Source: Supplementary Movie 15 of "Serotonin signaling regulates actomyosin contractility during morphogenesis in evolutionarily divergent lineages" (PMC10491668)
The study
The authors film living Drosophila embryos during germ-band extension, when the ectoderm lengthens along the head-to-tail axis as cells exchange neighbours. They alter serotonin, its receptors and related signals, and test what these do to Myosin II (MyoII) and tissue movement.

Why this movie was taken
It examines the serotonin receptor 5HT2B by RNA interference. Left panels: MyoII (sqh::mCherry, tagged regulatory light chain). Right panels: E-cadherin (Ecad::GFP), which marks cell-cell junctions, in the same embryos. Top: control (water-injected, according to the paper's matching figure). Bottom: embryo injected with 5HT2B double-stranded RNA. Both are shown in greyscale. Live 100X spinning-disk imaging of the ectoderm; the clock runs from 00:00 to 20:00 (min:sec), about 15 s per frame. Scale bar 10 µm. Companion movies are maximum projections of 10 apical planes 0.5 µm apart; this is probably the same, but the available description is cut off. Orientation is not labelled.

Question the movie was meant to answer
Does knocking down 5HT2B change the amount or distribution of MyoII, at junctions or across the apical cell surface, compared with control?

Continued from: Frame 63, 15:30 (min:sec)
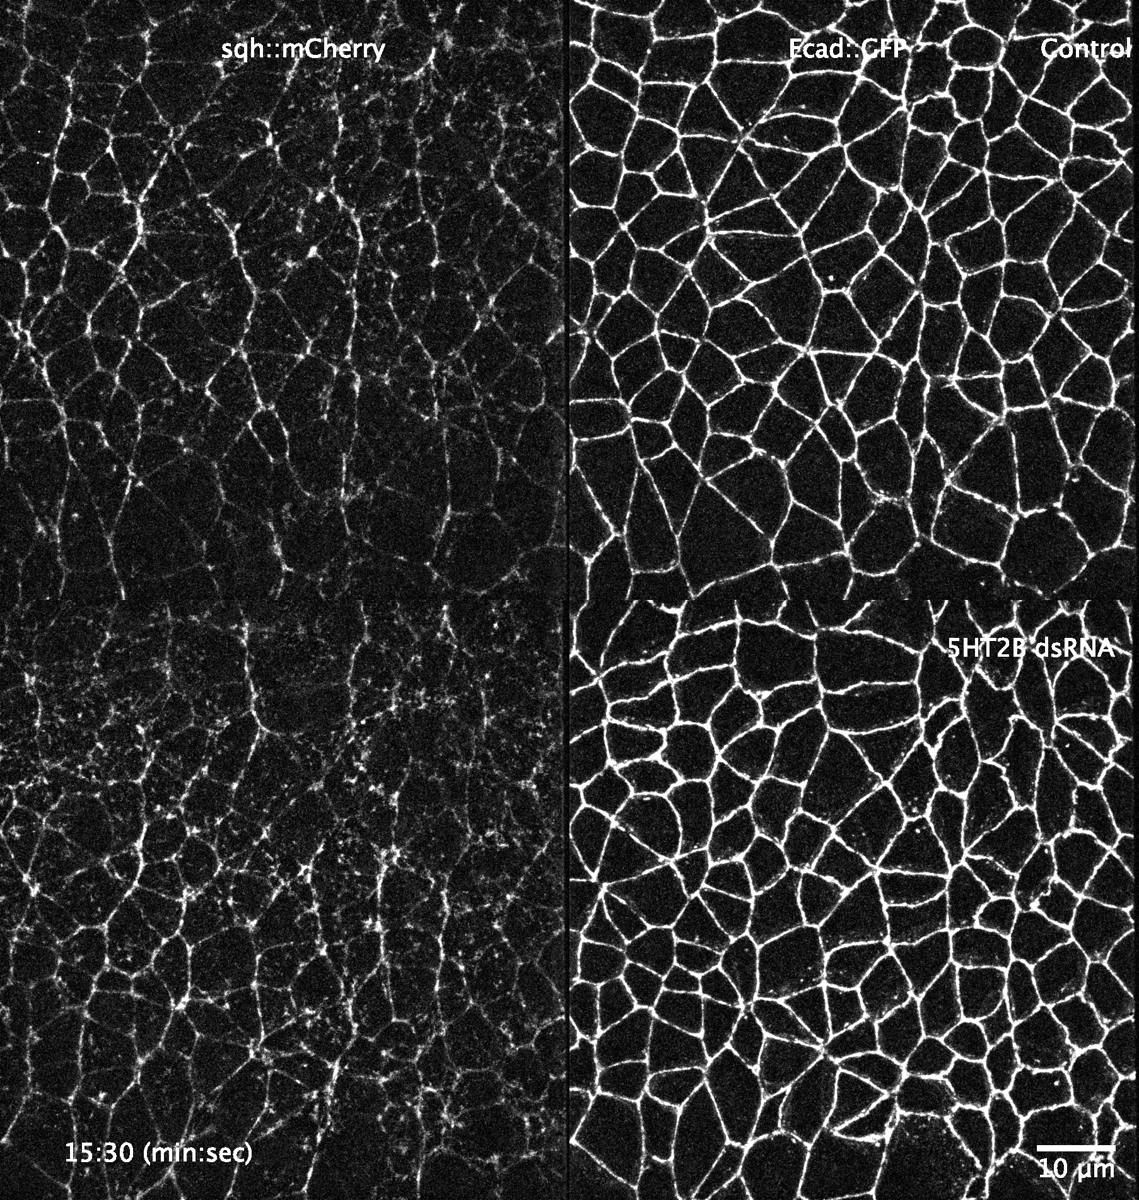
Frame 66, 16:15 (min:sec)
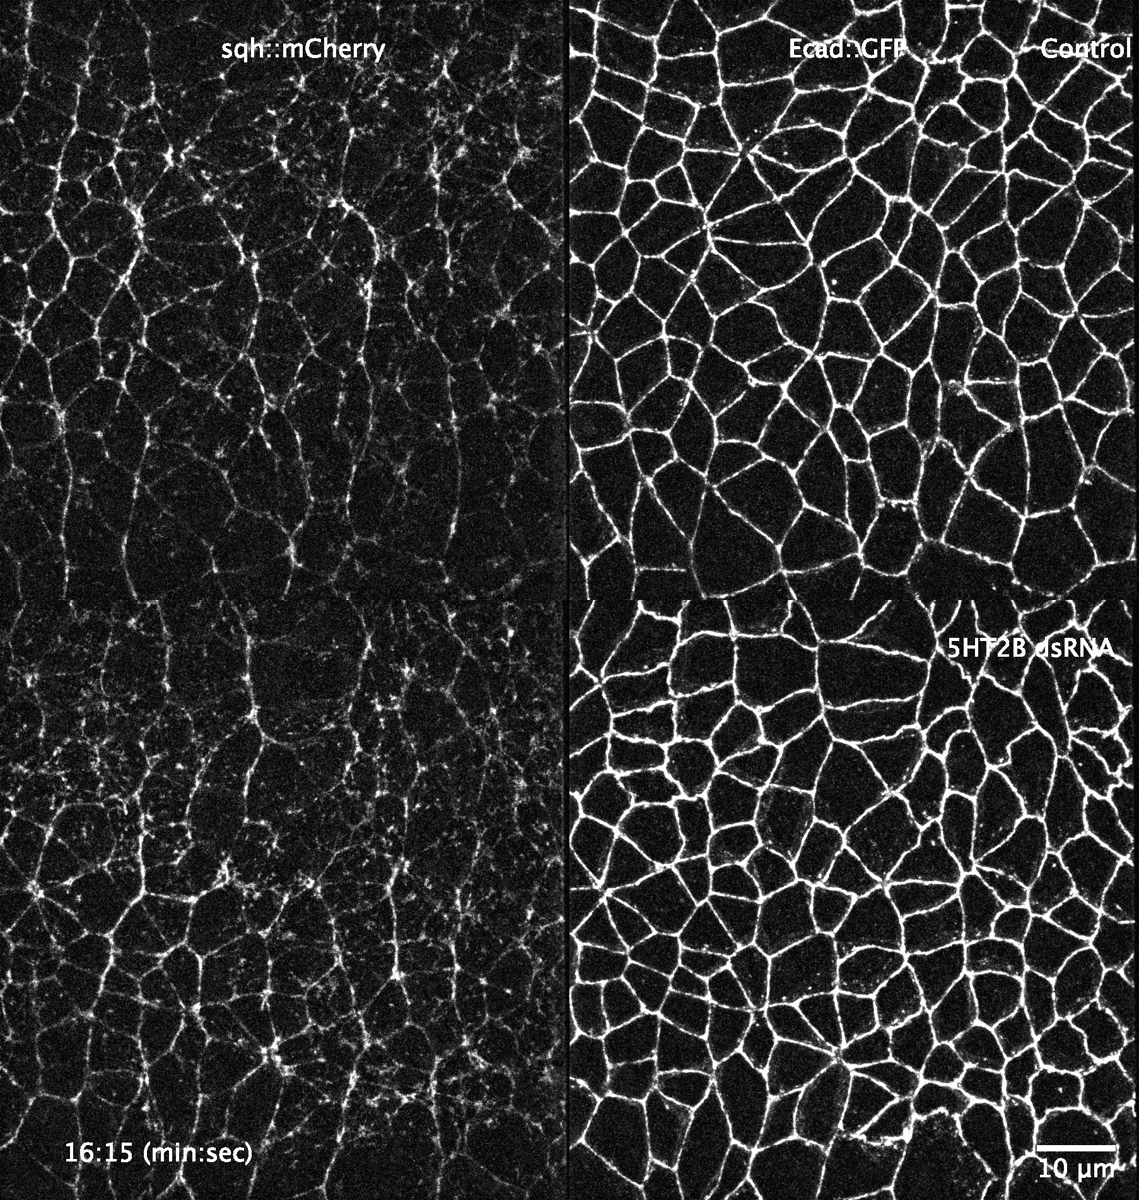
MyoII in both ectoderms is concentrating where several cells meet, as if tension were being focused on multicellular vertices. In the 5HT2B-depleted embryo, the midline-side wedge-cell vertex gains a bright, star-shaped MyoII focus by 16:00 that persists at 16:15. The contacts on its head-to-tail-facing flanks keep shortening, consistent with a rosette under tension on its way to resolving, while at the other end of the wedge cells the newer contact holds. Farther from the midline, medial clusters gather by 16:00 over a group of small cells that are flattened with wavy E-cadherin borders, probably another local pulse, while a kinked contact nearer the midline straightens from 15:45. The once-ruffled apex keeps its wedge shape.

In control, MyoII also gathers at convergent vertices away from the midline, with medial clusters around them, and its lines run more continuously between the large midline-side cells. Depleted MyoII remains richer medially, but similar vertex foci in both embryos suggest that depletion leaves this organisation intact.

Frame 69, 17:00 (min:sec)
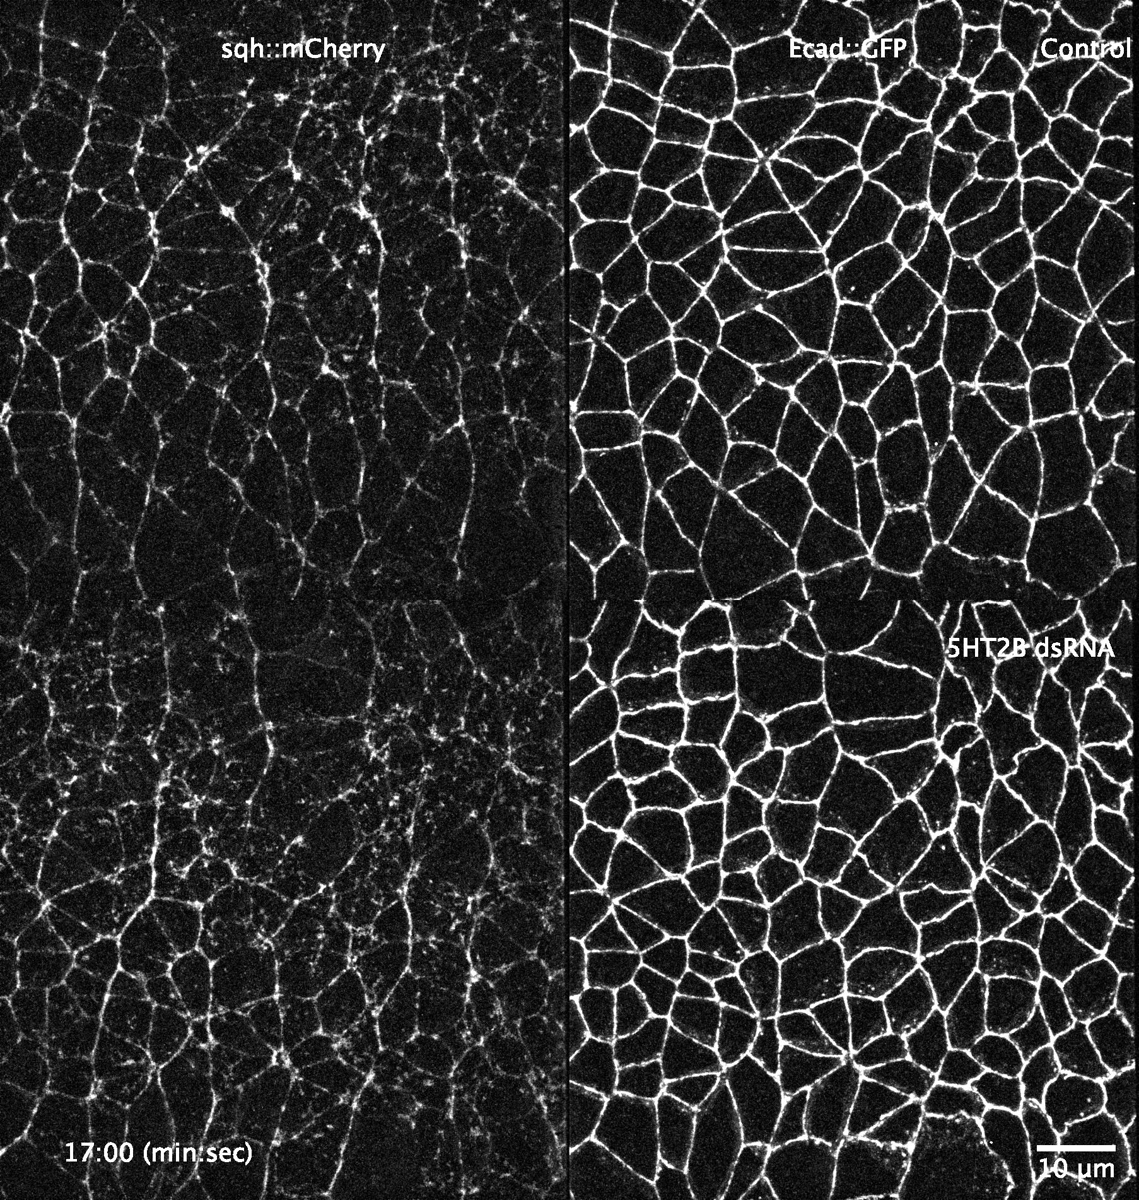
The 5HT2B-depleted ectoderm resolves its midline-side wedge-cell rosette as a local pulse relaxes. After the star-shaped MyoII focus of 16:15 weakens, the cells on its head-to-tail-facing flanks lose contact, and at 17:00 a new contact about 1 µm long joins a wedge cell to the cell on the midline side. In other embryos, pulsed medial contraction of the cells anterior and posterior to such a vertex helps drive this step (PMC4775222), so the earlier focus may have aided it. Farther from the midline, small cells that were flattened with wavy E-cadherin borders become rounder and smoother by 16:45–17:00, while MyoII clusters broaden across the mid-field. A few cells there gain kinked contacts, probably because local pull is again shortening membrane faster than it is removed.

In control, MyoII intensifies by 16:45–17:00 at convergent vertices and on short head-to-tail-facing segments away from the midline, while small cells nearby develop kinked borders. A punctate E-cadherin border of the rounded midline-side cell becomes more continuous.

Control's brightest junctions now match or exceed those in the depleted embryo, whose excess is mainly medial. A uniform increase in both pools therefore does not describe this moment.

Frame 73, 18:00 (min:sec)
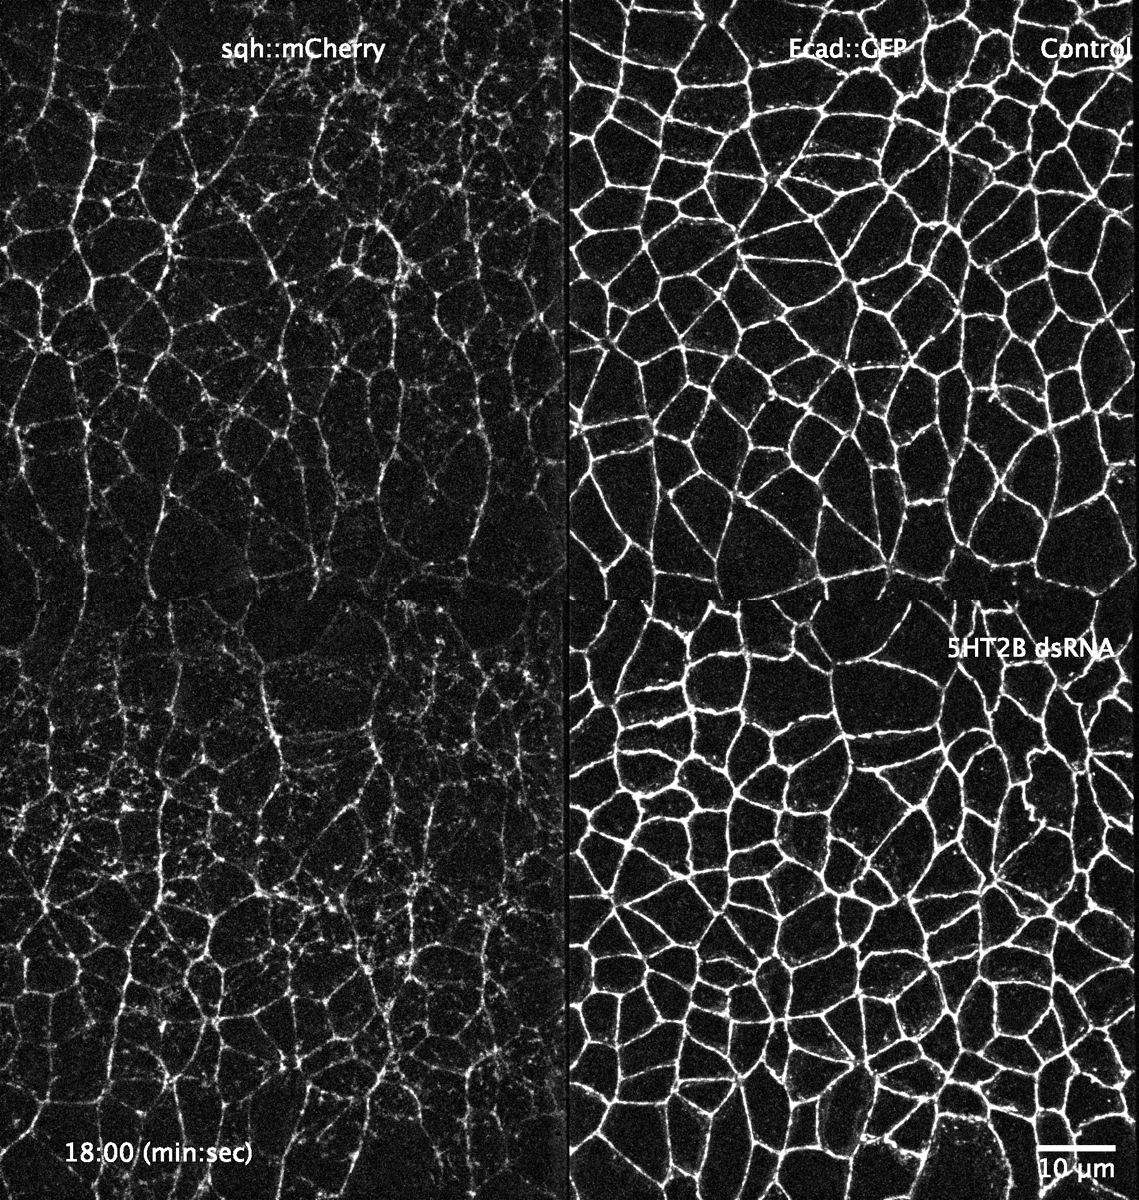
The medial-apical pulses in the 5HT2B-depleted ectoderm are moving to new cells, and membrane buckling can outlast the local MyoII. Farther from the midline, a MyoII focus flares beside a kinked contact at about 17:15 and fades. That contact then crumples into a long jagged border by 17:30–18:00, probably slack membrane that has not yet been removed, although pushing by neighbours could contribute. The small rounded apex nearby reopens into an oval. In mid-field, clusters gather by 17:30 where a small cell is pinched, and others build over flattened cells with wavy borders. The new contact at the midline-side wedge vertex has lengthened to about 2 µm, so the rosette is coming apart and its former flank neighbours stay separated.

In control, the bright vertex foci of 17:00 weaken by 17:30. By 18:00 MyoII outlines a small rounded cell and forms longer junctional lines reaching the midline-side cells, while a cell farther out develops a jagged outline.

Junctional levels are now similar, and the depleted embryo's excess is mainly medial and patchy. Buckling in control too argues against depletion being needed for it.

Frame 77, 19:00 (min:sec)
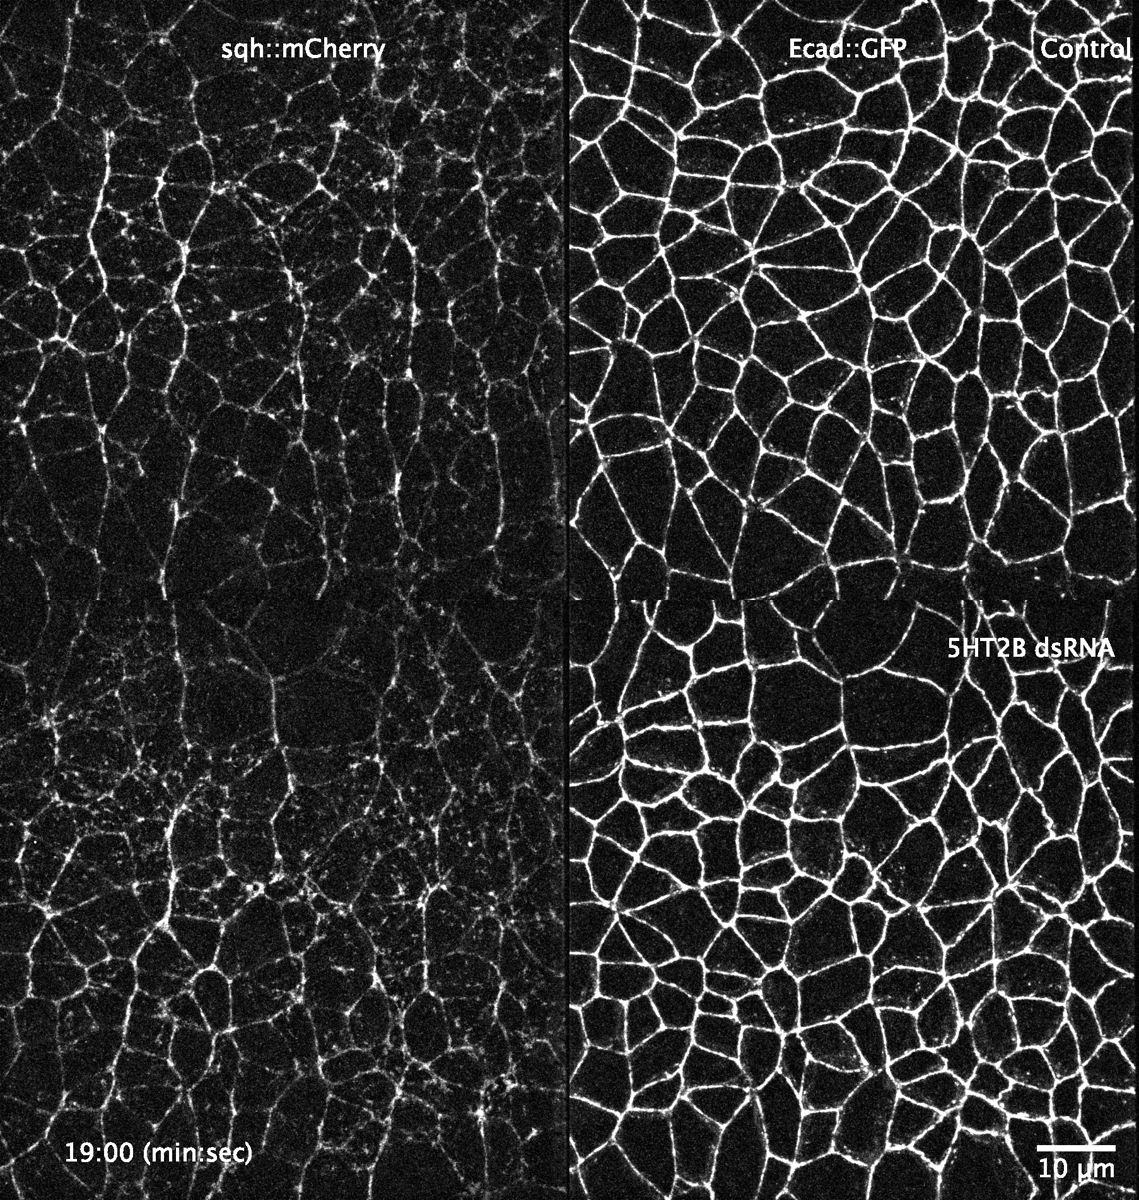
The 5HT2B-depleted ectoderm is removing or taking up slack membrane in one place while a new pulse crumples membrane in another. Farther from the midline, the jagged E-cadherin border loses most of its folds between 18:15 and 18:45, leaving a gentle wave by 19:00. MyoII there is weak, which fits endocytic removal or neighbours pulling the slack out. In mid-field, MyoII clusters gather beside a small cell whose contacts become kinked and thin or beaded from 18:30. Coarse medial clusters elsewhere become finer as one long junctional line brightens. The new contact at the wedge-cell vertex keeps growing, to about 3 µm, whereas a star-shaped vertex farther from the midline stays gathered.

A few large cells on the side away from the midline have broad, smooth apices and almost no medial MyoII. Two of them have been widening since about 16:00 and becoming rounder, so they may be entering mitosis, but none divides here. Medial excess is therefore not uniform across the depleted tissue.

In control, MyoII leaves the ring around the small rounded cell and sharpens into several long lines, now as bright as depleted junctions or brighter except near the midline. The remaining contrast is mainly medial.

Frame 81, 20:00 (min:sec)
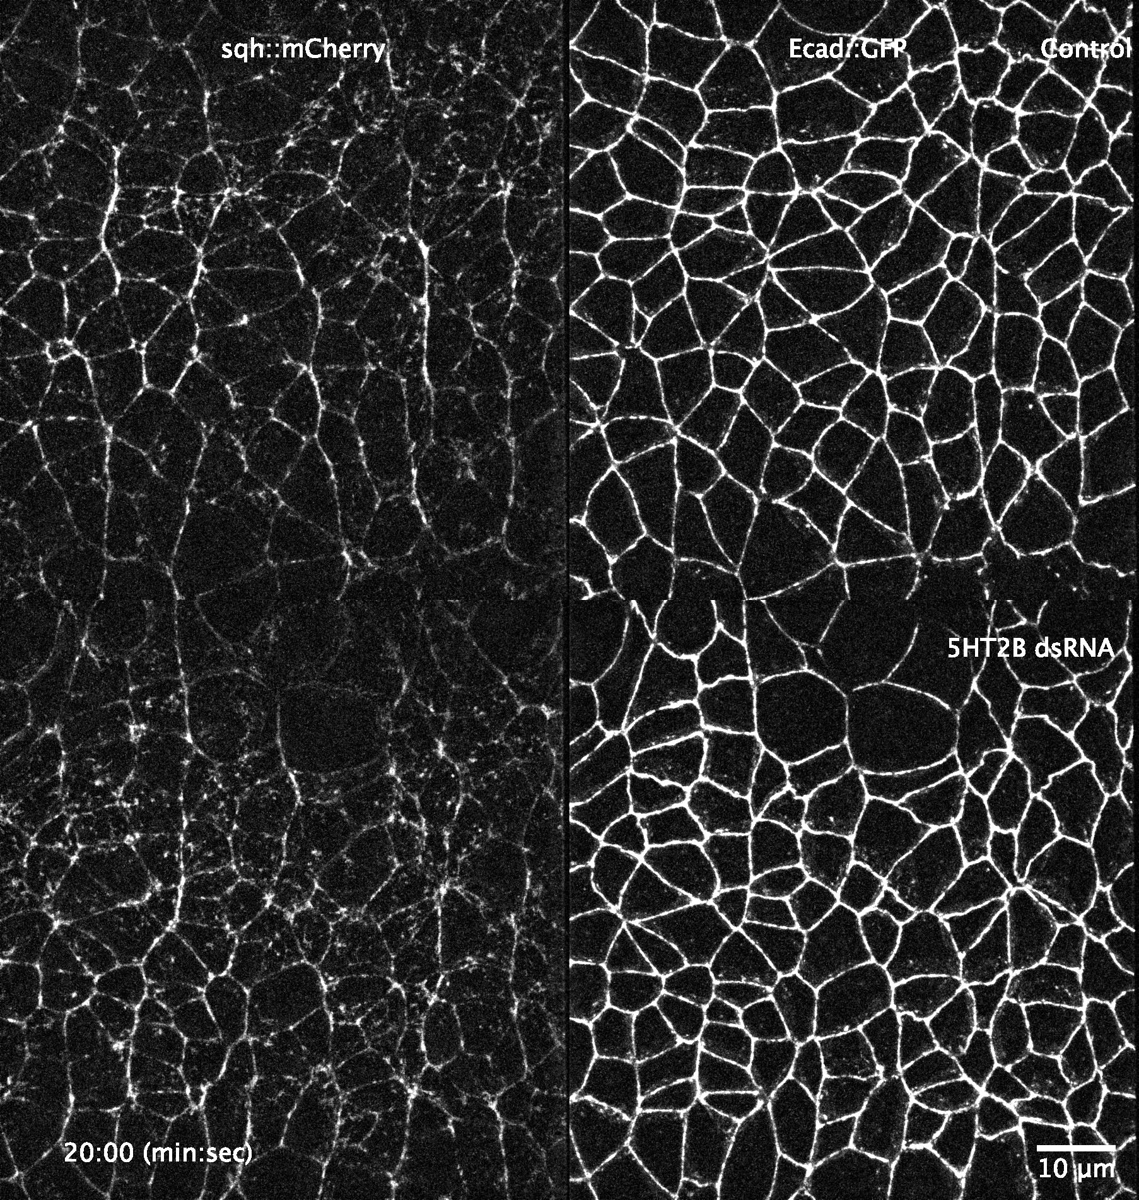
Local apical contraction keeps moving from cell to cell in both ectoderms. In the 5HT2B-depleted embryo, the pinched, beaded mid-field contacts stay crumpled until about 19:45, then open into smoother outlines by 20:00. Meanwhile, a small oval apex below the large smooth cells collapses from 19:15 into a puckered patch, near MyoII clusters already present at 19:00. The two large cells reach about 115 and 135 µm², becoming rounder, and E-cadherin and MyoII weaken on borders of the larger one. Widening at the junction level begins about 12 minutes before cytokinesis in other embryos of this stage (PMC11165716), so mitotic rounding fits even though none divides. The wedge-cell contact persists at about 3 µm.

In control, one cell shrinks to a small, rounded apex as MyoII gathers beside it, at the end of a strong junctional line. Medial clusters also build farther from the midline.

Junctional MyoII is now about equal overall: control leads in the mid-field and away from the midline, while depleted junctions stay richer next to it and medial clusters remain more widespread. Depletion has not abolished pulsing or planar polarity. A restraining role for 5HT2B remains possible, but control's rise over 20 minutes means that this single pair cannot separate it from stage or position.

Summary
The ectoderm combines a persistent, planar-polarised junctional MyoII pool with medial-apical clusters that assemble and disperse in pulses. At 00:00 both embryos are polarised, but the 5HT2B-depleted one has stronger MyoII lines, more medial clusters and more continuous E-cadherin. Both tissues converge toward the presumed ventral midline and lengthen head to tail from the first frames. Over 20 minutes each ends roughly 45% narrower and 70% longer by local deformation. Complete neighbour exchanges occur in both: head-to-tail neighbours part, and the cells between them meet through lasting new contacts.

Pulses move from cell to cell. Some coincide with shrinking apices and buckled contacts that later recover, as in the depleted embryo at 10:15–11:00. One ruffled apex, probably squeezed during a nearby exchange, reopens by 11:45. Control junctions consolidate early, and their MyoII strengthens and spreads toward the midline. Junctional levels are similar by 17:00–20:00, while the depleted embryo keeps more medial clusters. Pulsing, polarity and extension therefore survive the depletion.

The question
This movie answers partly. 5HT2B depletion is associated with more MyoII in both pools early on: at 00:00 its head-to-tail-facing contacts are about 1.5 times as bright as control's. The medial excess lasts to the end, but bright clusters go from about seven times control's coverage to about 1.5 times. The junctional excess fades to overall parity by 17:00–20:00; at 20:00 control leads in the mid-field and away from the midline, and depleted junctions lead next to it. Nearly all of this change is control rising, since depleted levels vary little.

A restraining role for 5HT2B, mainly evident medially, is plausible. The companion movie of the 5HT2B null mutant supports it: there the mutant stays richer in both pools throughout 25 minutes. In the present pair, one embryo per condition, with different starting E-cadherin patterns, smaller midline-side cells in the depleted field and control MyoII rising throughout, cannot separate that role from stage, position or imaging depth. Receptor knockdown is not shown here, and intensities depend on how each panel was displayed.

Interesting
Large, smooth cells away from the midline in the depleted embryo widen and become rounder from about 16:00, two of them reaching about 115 and 135 µm² by 20:00, with little medial MyoII. They may be entering mitosis, which would suggest that this embryo is older than control; moderately likely, since none divides. A histone or tubulin marker, with movies aligned to mesoderm invagination, would test both ideas.

The depleted embryo's wedge cells resolve the multicellular vertices at both ends stepwise: new contacts open at 11:45, 14:45 and 17:00, the last after a strong MyoII focus at 16:00–16:15. Contraction of cells anterior and posterior to such vertices promotes new-contact growth in other embryos (PMC4775222), so recurrent foci may help here, although they could equally hold the vertex together at first. Another star-shaped vertex farther out stays gathered to 20:00. Comparing rosette lifetimes in many embryos, with local inactivation of medial MyoII, would show whether the extra medial pool changes resolution.

Contacts buckle and later straighten in both embryos; one depleted contact smooths at 18:15–18:45 with weak MyoII. Contraction may outpace membrane removal, leaving slack that endocytosis or neighbours then take up. The buckling is clear, its cause uncertain. Imaging a membrane marker with clathrin, and blocking endocytosis acutely, could distinguish these.

